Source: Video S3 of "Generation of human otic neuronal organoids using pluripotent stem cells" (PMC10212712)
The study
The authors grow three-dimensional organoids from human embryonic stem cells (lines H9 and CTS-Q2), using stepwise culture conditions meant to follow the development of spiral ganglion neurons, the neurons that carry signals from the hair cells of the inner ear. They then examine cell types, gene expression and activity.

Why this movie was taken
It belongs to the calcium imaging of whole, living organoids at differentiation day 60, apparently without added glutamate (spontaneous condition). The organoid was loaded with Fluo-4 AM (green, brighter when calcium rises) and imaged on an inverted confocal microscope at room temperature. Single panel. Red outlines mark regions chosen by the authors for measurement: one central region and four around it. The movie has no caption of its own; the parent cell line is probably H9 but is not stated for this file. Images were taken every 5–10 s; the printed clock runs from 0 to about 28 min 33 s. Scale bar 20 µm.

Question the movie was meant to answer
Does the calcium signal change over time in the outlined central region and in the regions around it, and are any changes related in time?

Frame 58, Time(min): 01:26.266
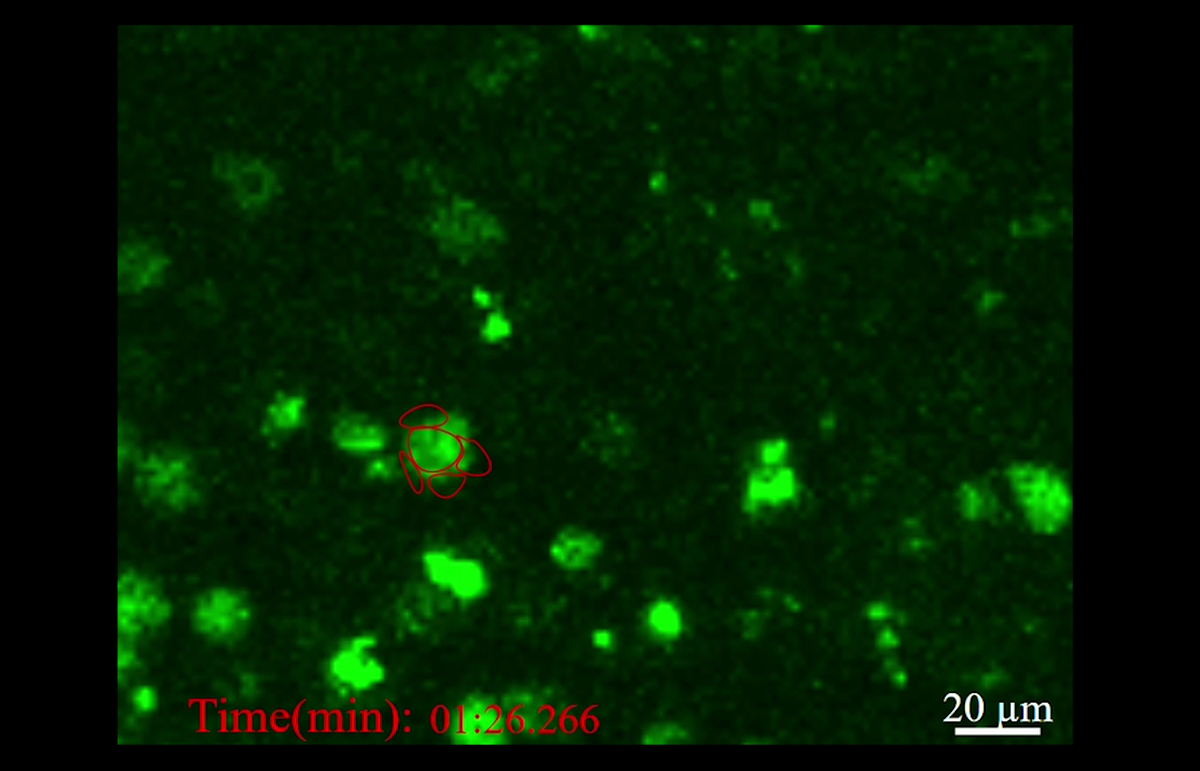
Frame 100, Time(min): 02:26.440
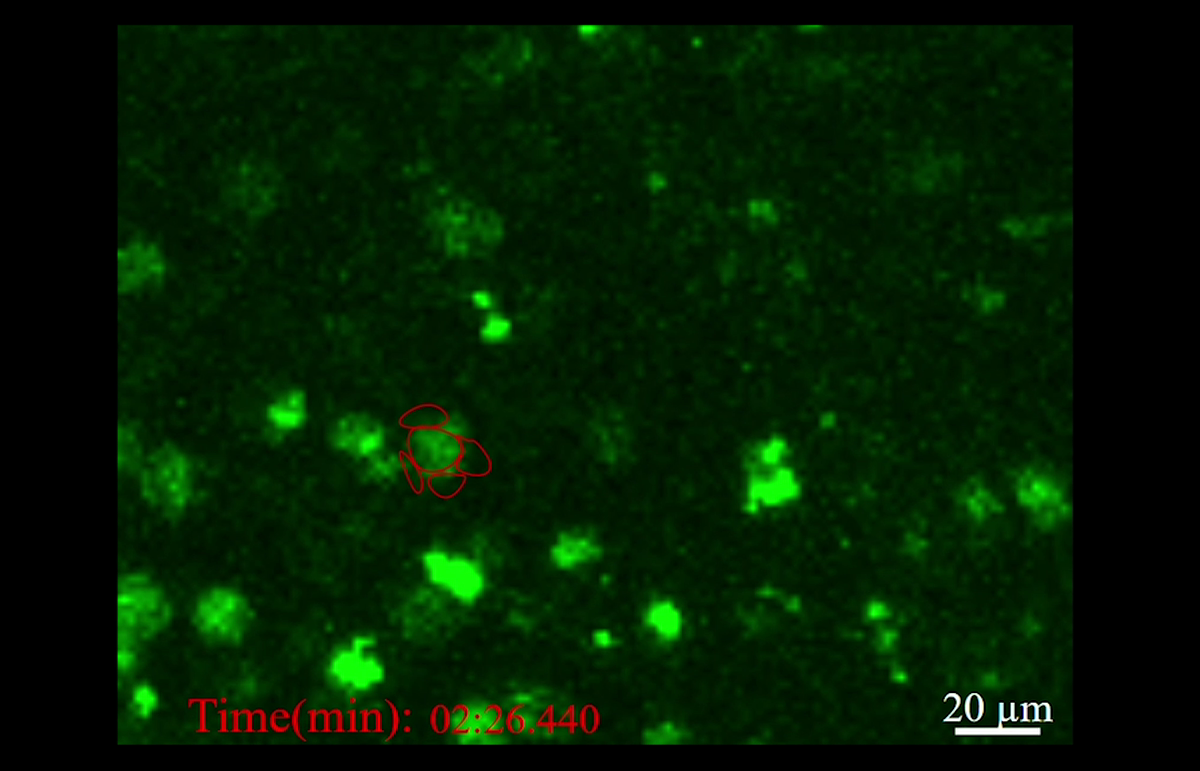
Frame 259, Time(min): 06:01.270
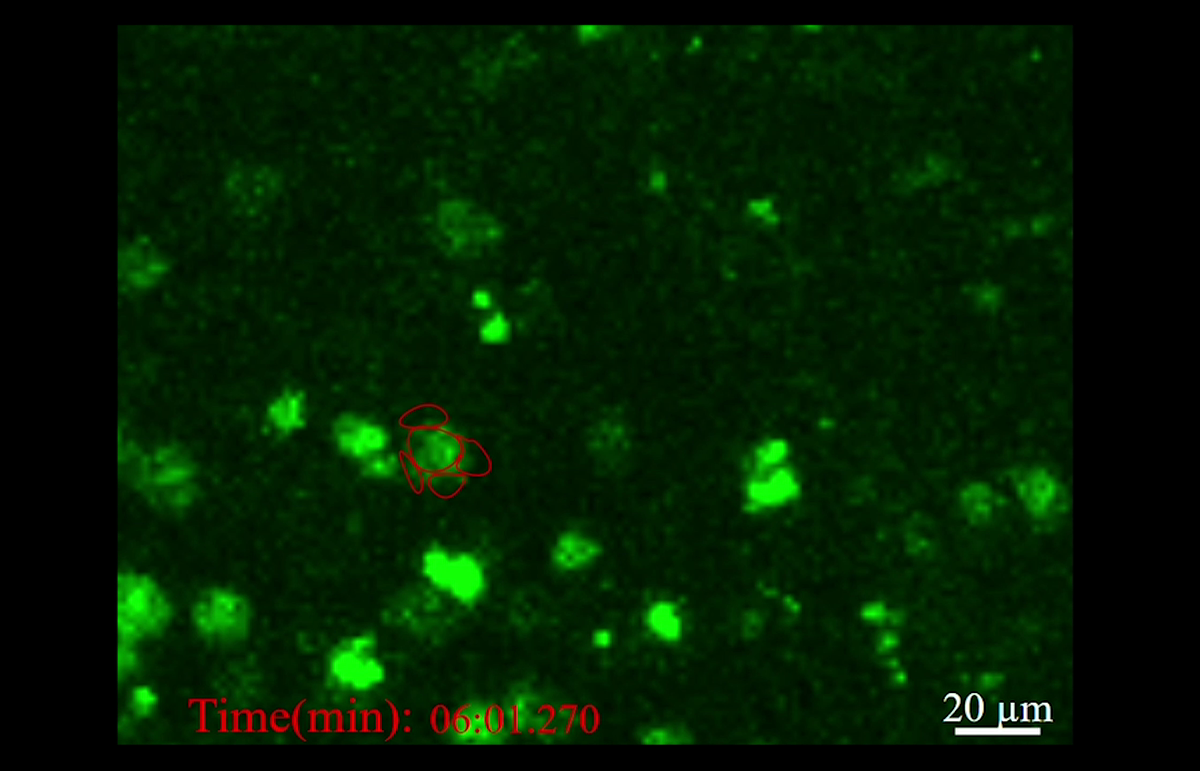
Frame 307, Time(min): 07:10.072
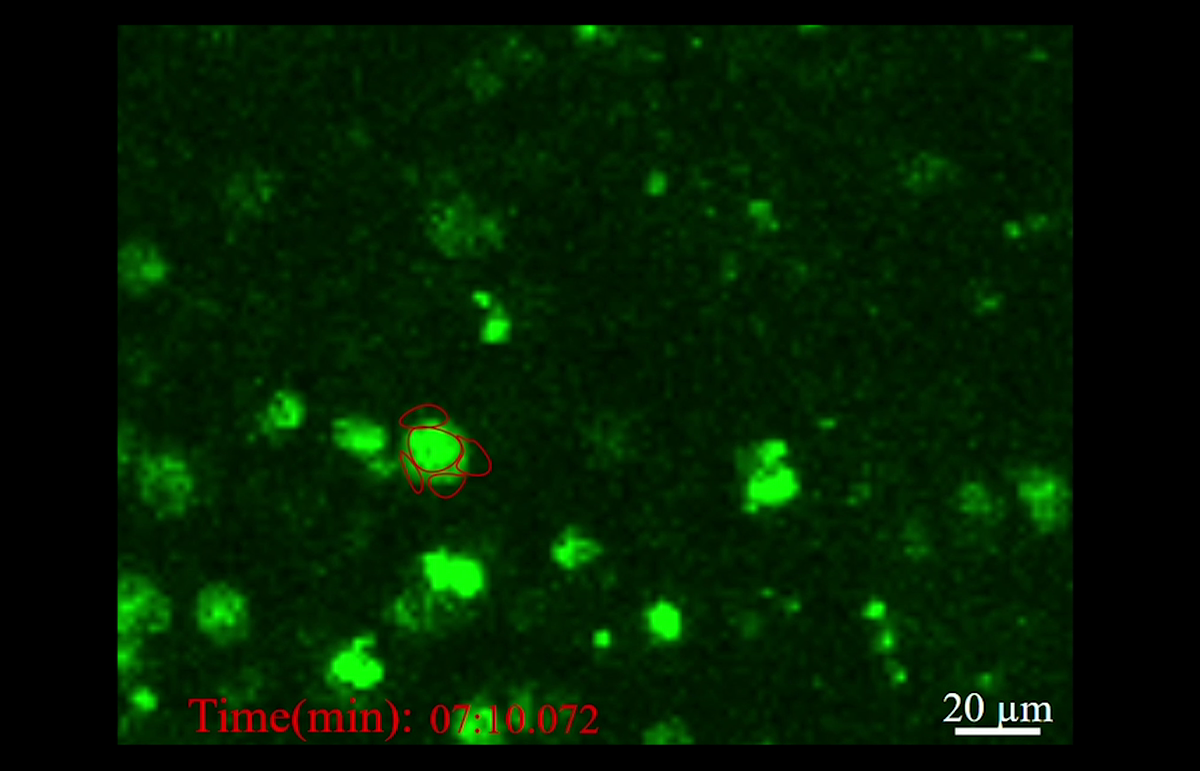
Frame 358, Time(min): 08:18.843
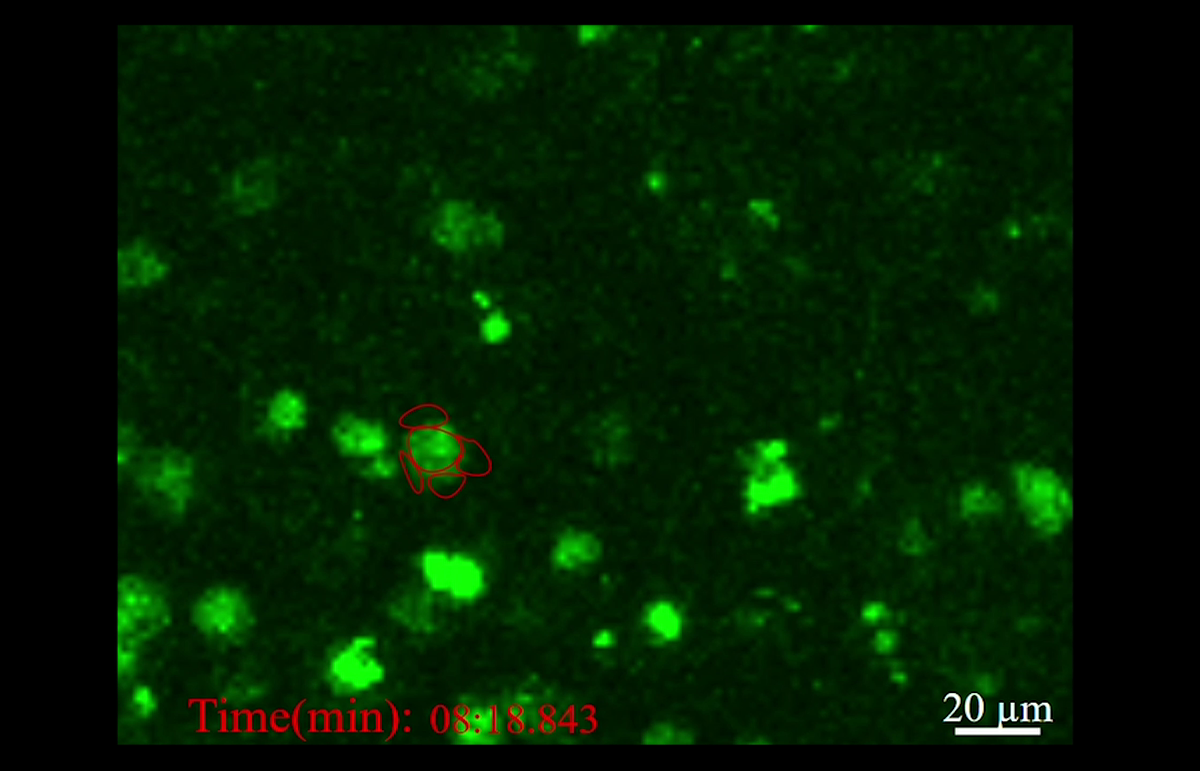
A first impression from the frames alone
A different sector beside the same cell joins its calcium events, and the strong lobes hardly repeat. Seen in frames: the upper-right gap lights in event 1. The right/lower side lights weakly in events 2 and 4, the lower region in event 5, the upper in event 6, the right in event 7, and the left with tissue beyond it in event 9. Events 3 and 8 show little beyond a rim. Blur would repeat in the same shape and scale with core brightness; here event 7 is the brightest and event 9 the weakest, yet each has its own lobe. Inference: the core may be a hub touched by several small neighbours that take turns (satellite-glia-like cells around a neuron would be arranged this way). Alternatively one cell bulges in a new direction at each calcium pulse, avoiding recently used cortex. Either would be an unusual arrangement in an otic organoid, and the order does not simply rotate.

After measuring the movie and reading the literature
Cell brightens with different neighbouring patches each time
In a lab-grown human inner-ear nerve organoid, six of nine calcium flashes of one cell were joined by a bright patch beside it, in about four or five different directions; the authors already describe and plot this, and the movie cannot tell whether the patches are neighbouring cells or parts of the same cell.

In one outlined cell, six of nine main calcium events are joined by a compact patch beside it. The patches lie upper right, lower right, below, above, right and lower left. The other three events show only a weak rim, which may be glare. One halo scaled by brightness leaves residuals up to 19 noise standard deviations, and drift is below one pixel, so the strong patches are not simple blur.

The first reader's second claim, that lobes hardly repeat, fails. Events 2 and 7 share nearly the same sector (map correlation 0.80) and event 5 overlaps event 2 (0.69); only events 1, 6 and 9 are clearly distinct. Six lobes occupy about four or five sectors, and their spacing is ordinary for random directions (40%). In Video S2, one site lights twice with map correlation 0.95 and another with 0.64. Nothing here shows taking turns or avoiding used cortex.

The cause is untested: no membrane dye, z-stack or marker exists. Coupled neighbours fit best, because sites are reused and most patches in this movie keep their width. Against that, the right sector is at background when quiet, and one Video S2 patch was wider in decay than in rise at equal brightness, as a bulge might be, although saturation confuses the test. Bulges with raised calcium are known in other cells (PMC7817837). I drop an earlier argument that a detached Video S2 region fires alone, because its core was about 88% saturated then. Satellite glia are unsupported: S100B and GFAP RNA are near zero at day 60.

Direction is also unproven. In two of six lobes the rise starts first in the patch, in one the saturated core is ahead, and three are unresolved at 8.6 s sampling. This does not support the authors' wording that the core fires outward, but does not establish the reverse.

The pattern itself is in the source paper. It says the core fires 'to peripheral regions at different directions sequentially', citing this movie and four organoids. Fig 7B-C shows the Video S2 rosette, and Fig S4c plots the same sequence as here, with lower, upper, right and left regions dominating in events 5, 6, 7 and the last. The nearest other paper opened, on zebrafish satellite glia (PMC10564127), reports solitary and shared transients but no such core. What remains new is only a check of one rosette.

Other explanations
(1) Blebs or protrusions of one cell in changing directions, about 25%. For: lobes touch the core, none in S3 was seen apart from a core event, resting sectors are near background; the S2 ROI3 lobe widens from about 26 to 37 px and then shrinks, and S2 ROI4 widens from 16 to 30 px; raised calcium in expanding blebs is published (PMC7817837). Against: reuse of the same S2 site with 0.95 map correlation; mostly stable widths in S3; S2 ROI3 stays bright about 10 min; clipping widens bright shapes. (2) Calcium entering different processes of one branched cell, about 12%; not separable here. (3) Blur, scatter or drift, about 5% for the strong lobes; plausible for the rims of e3 and e4. (4) Independent neighbours coinciding by chance, about 3%. The authors' direction (core fires to periphery) is a separate question: among six S3 lobes the foot appears first in the lobe in 2 (e1 0.54 against 0.12+/-0.15; e5 0.19+/-0.02 against -0.03+/-0.10), the core is ahead in 1 (e7, saturated), and 3 are unresolved; half-rise agrees within about one sample. Neither direction is shown.

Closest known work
PMC10212712 (opened; source) is the nearest: same movie, same effect, read as transmission between neighbouring neurons; it has no angle or timing analysis. PMC10564127 (opened, passages): zebrafish DRG satellite glia show isolated, simultaneous and microdomain calcium transients; similar mix of solitary and shared events, but in vivo, in identified glia, and not around one core. PMC7817837 (opened, passages): calcium rises in expanding blebs of DLD1 cells; bears on the bleb rival only. PMC12866767 (opened, passages): human otic neuronal spheroids with calcium activity; no rosette in the passages returned. PMC13237392 (opened, passages): review of cochlear calcium waves; different geometry. PMC6739638 (abstract only): synchronous calcium in cultures from human cerebral organoids. What is left as new is only the check: blur rejected, sites reused, direction unproven.

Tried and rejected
Fixed blur for strong lobes: rejected. Drift: rejected. Sector avoidance or turn-taking: not supported. Consistent lead of lobe or core: not found. Bleb test by lobe width: stable in most S3 lobes, changing in S2 ROI3 and ROI4, inconclusive because of clipping. S2 ROI6 as a lone neighbour: withdrawn, core saturated. Satellite glia: no marker in the movie, low S100B and GFAP at d60. A check stopped at an indexing error after the drift and e1-e7 timing output, and a check failed; timing and decay were rerun in checks. The planned NMF was not rerun.

